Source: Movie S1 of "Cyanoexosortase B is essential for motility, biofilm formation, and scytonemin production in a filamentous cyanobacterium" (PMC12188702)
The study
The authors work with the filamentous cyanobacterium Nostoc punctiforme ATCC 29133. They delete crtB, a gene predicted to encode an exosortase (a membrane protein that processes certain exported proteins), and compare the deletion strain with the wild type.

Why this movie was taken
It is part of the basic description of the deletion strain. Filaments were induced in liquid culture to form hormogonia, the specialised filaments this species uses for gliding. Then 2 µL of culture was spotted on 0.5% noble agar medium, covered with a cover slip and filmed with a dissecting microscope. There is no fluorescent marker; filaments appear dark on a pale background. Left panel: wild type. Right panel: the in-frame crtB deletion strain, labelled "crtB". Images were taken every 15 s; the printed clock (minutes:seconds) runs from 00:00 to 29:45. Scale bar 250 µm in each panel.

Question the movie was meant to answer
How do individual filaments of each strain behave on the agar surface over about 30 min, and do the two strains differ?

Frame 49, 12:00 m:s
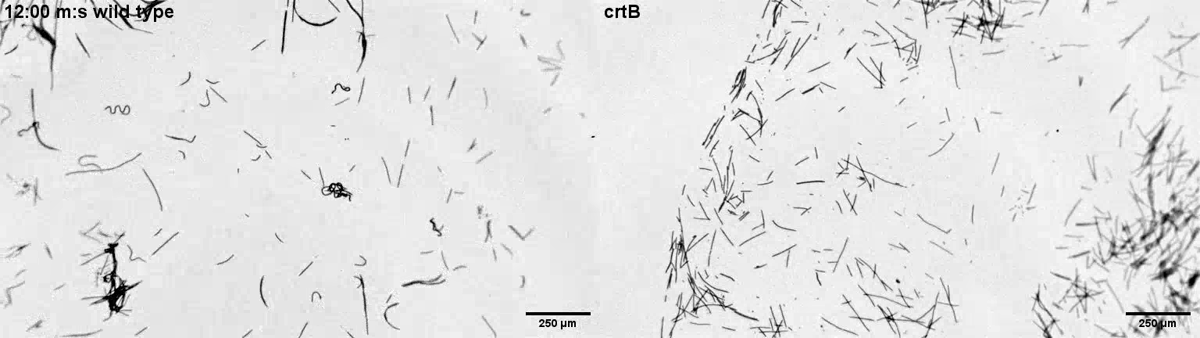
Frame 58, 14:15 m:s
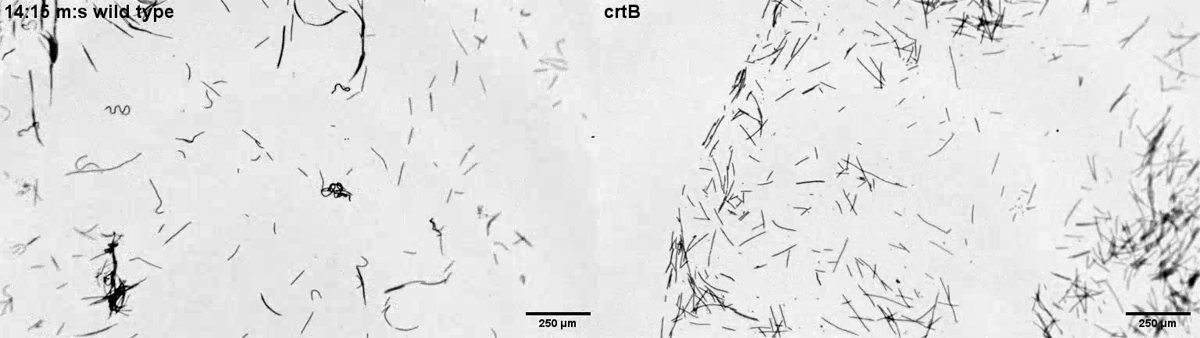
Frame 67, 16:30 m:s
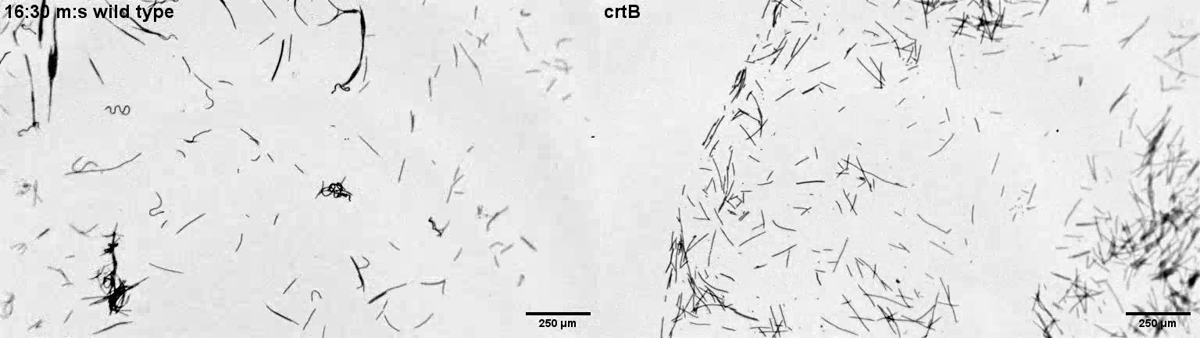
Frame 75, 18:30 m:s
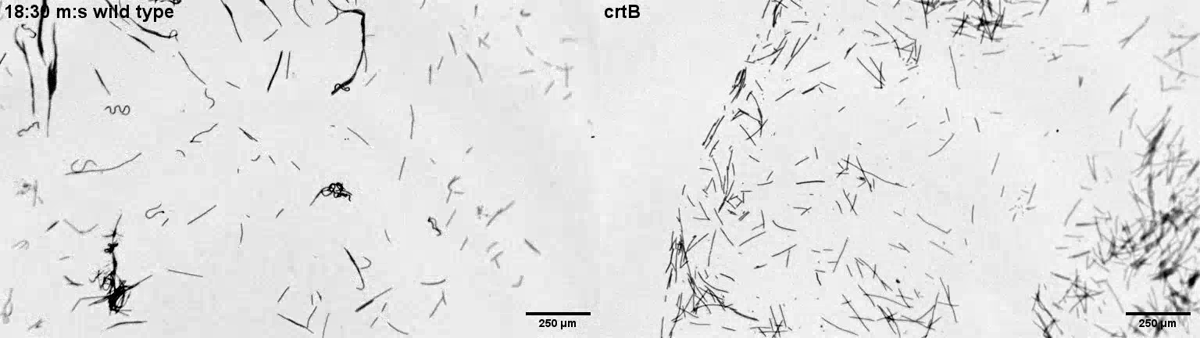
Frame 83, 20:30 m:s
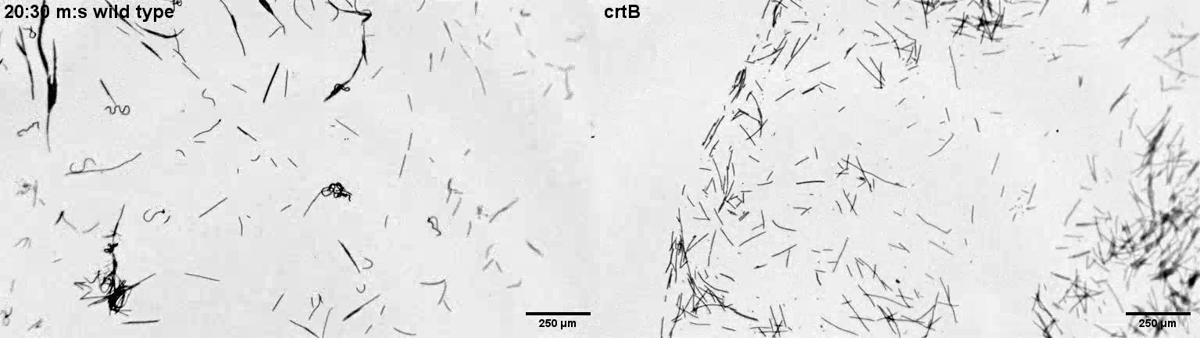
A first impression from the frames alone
A bundle travels as a persistent comet: thin leading tip, dense body and trailing strands keep their order and spacing. Seen: from about 15:15 to 29:45 a thin tip stays ahead of a dense body while the whole advances about 350 µm (roughly 25 µm/min). The tip-to-body distance stays roughly constant or shrinks slightly (order of 150 µm), although a second thick strand joins at about 18:30-20:30 and the rear later splays. Inference: members moving independently at their own speeds should spread out or let the fastest escape. A held formation suggests direction and speed are coupled within the bundle, perhaps by shared polysaccharide or by a leader laying a track that followers use. Simple equality of speeds is the plain alternative.

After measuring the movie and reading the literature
One gliding bacterial bundle keeps its formation
In one of three bundles measured or examined in a single wild-type Nostoc film, merged filaments glided about 14 minutes with almost fixed spacing, tighter than most but not all separate filaments moving the same way, which suggests contact between them but does not prove it.

Adhesion, polysaccharide and leadership cannot be tested in this movie: nothing is labelled, stained or cut. What can be tested is whether the formation holds, and whether separate filaments hold as well.

One wild-type bundle travels as described. A thin strand enters first, and a dense body docks on its side at about 11:30-13:45. From 15:15 to 29:45 the tip moves at 26.5 and the body front at 26.3 µm/min over 379 µm. Over frames 56-110 the gap is 176 ± 5 µm and changes by -0.17 µm/min. A thickness step inside the leader keeps its place too. Drift is below one pixel. The observation is confirmed for this bundle.

It is not a rule. Of three bundles examined, this one is tight, a second holds more loosely, widening by 1.5 µm/min over about 4.3 min, and a third splits, its strands leaving in different directions. Even in the comet, the rear strand creeps forward by about 20 µm, and a second strand peels away at the end.

The plain alternative is equal speed. Over 8 min the comet's gap changes by a median of 0.41 and at most 1.17 µm/min. Unconnected pairs going the same way differ by a median of 8.1, or 5.1 when both are fast. But 3 of 13 fast pairs over 8 min, and 2 of 6 over 11 min, stay within the comet's maximum. The comet was also noticed because it held together. Coupling remains the better explanation, at about 65%, with chance equality at about 25%.

I withdraw one lead. The leader slowed when the body docked, but fast single filaments slow by 15% or more in 4 of 21 windows without any docking.

Sticky flanks are a reasonable cause: wild-type hormogonia carry surface polysaccharide and form cohesive aggregates. That is inference. The tip may be a long chain anchored in the body, so "leader" should not imply guidance. Exchange inside the saturated body is not excluded. No mutant filament moves (0 of 129 tracks), so cohesion there cannot be compared, and Movie S2 shows no comparable comet.

The source paper uses the movie only to show loss of motility. Nearest in print are Pseudanabaena comets, which move about 100 µm in 590 s with almost no internal rearrangement. What is left is one measured case in another genus.

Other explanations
(1) Equal speeds without coupling. For: unconnected fast pairs sometimes match (3 of 13 over 8 min; 2 of 6 over 11 min). Against: the median speed-matched pair drifts 5.1 µm/min, about 70 µm over 13.5 min, and leader step, tip and body edge all stayed together. About 25%.
(2) Leader-laid track. For: trail following is published in Pseudanabaena. Against: a track fixes path, not spacing. No trail is visible. As main cause about 10%.
(3) The tip is one long chain or two overlapping chains anchored in the body, so no active leader. For: the protruding 176 µm is close to the longest tracked objects, 193 µm, with a step at 66 µm. This describes the tip rather than competing with coupling, since the body must still be attached. About 50% as a description.
(4) Drift, focus or repeated frames. Against: static objects stay put and neighbours move in other directions. Under 2%.

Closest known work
Nearest: PMC8365994 (opened), Pseudanabaena sp. NIES-4403. Comet-like clusters keep shape; one moved about 100 µm in 590 s without change in relative cell positions, except some loosely bound filaments near the head. Same: comet, held positions. Different: genus; no long thin strand ahead is described in what I read. Left as new: a measured tip-to-body gap in one N. punctiforme bundle.
PMC10581220 (opened), Leptolyngbya boryana: comet-like clusters, genetics rather than spacing.
PMC11578882 (opened), Oscillatoria lutea: contact alignment gives bundles; no fixed spacing in the passages read.
PMC4284469 (opened), Phormidium: filaments in structures constantly move back and forth; a contrast.
PMC12286601 (opened), Fluctiforma: single-filament tracks, slime tubes, entanglement.
PMC11407516 (opened), N. punctiforme EbsA: aggregates and biofilms; no travelling bundles in the passages read.

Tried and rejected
Docking slows the leader: withdrawn. The tip went from 32-35 to 25-31 µm/min once, but single fast filaments also slow spontaneously (4 of 21 windows). The field average stayed flat, which does not rescue it.
All-pair comparison as the only null: replaced by distinct, speed-matched pairs, which weakened the contrast.
Bundles in general hold formation: rejected, 1 of 3 splits.
Stage drift: rejected.
Cross-correlation speeds inside the bundle were mostly 23-31 µm/min, but some windows gave 2.6-19.5 and one gave -2.6; possibly static objects or weak texture, so neither slip nor cohesion is claimed from them.
Tracking of the right-hand bundle by kymograph locked on a static filament and was discarded; it was judged by eye instead. Rear-strand values after frame 104 were discarded.

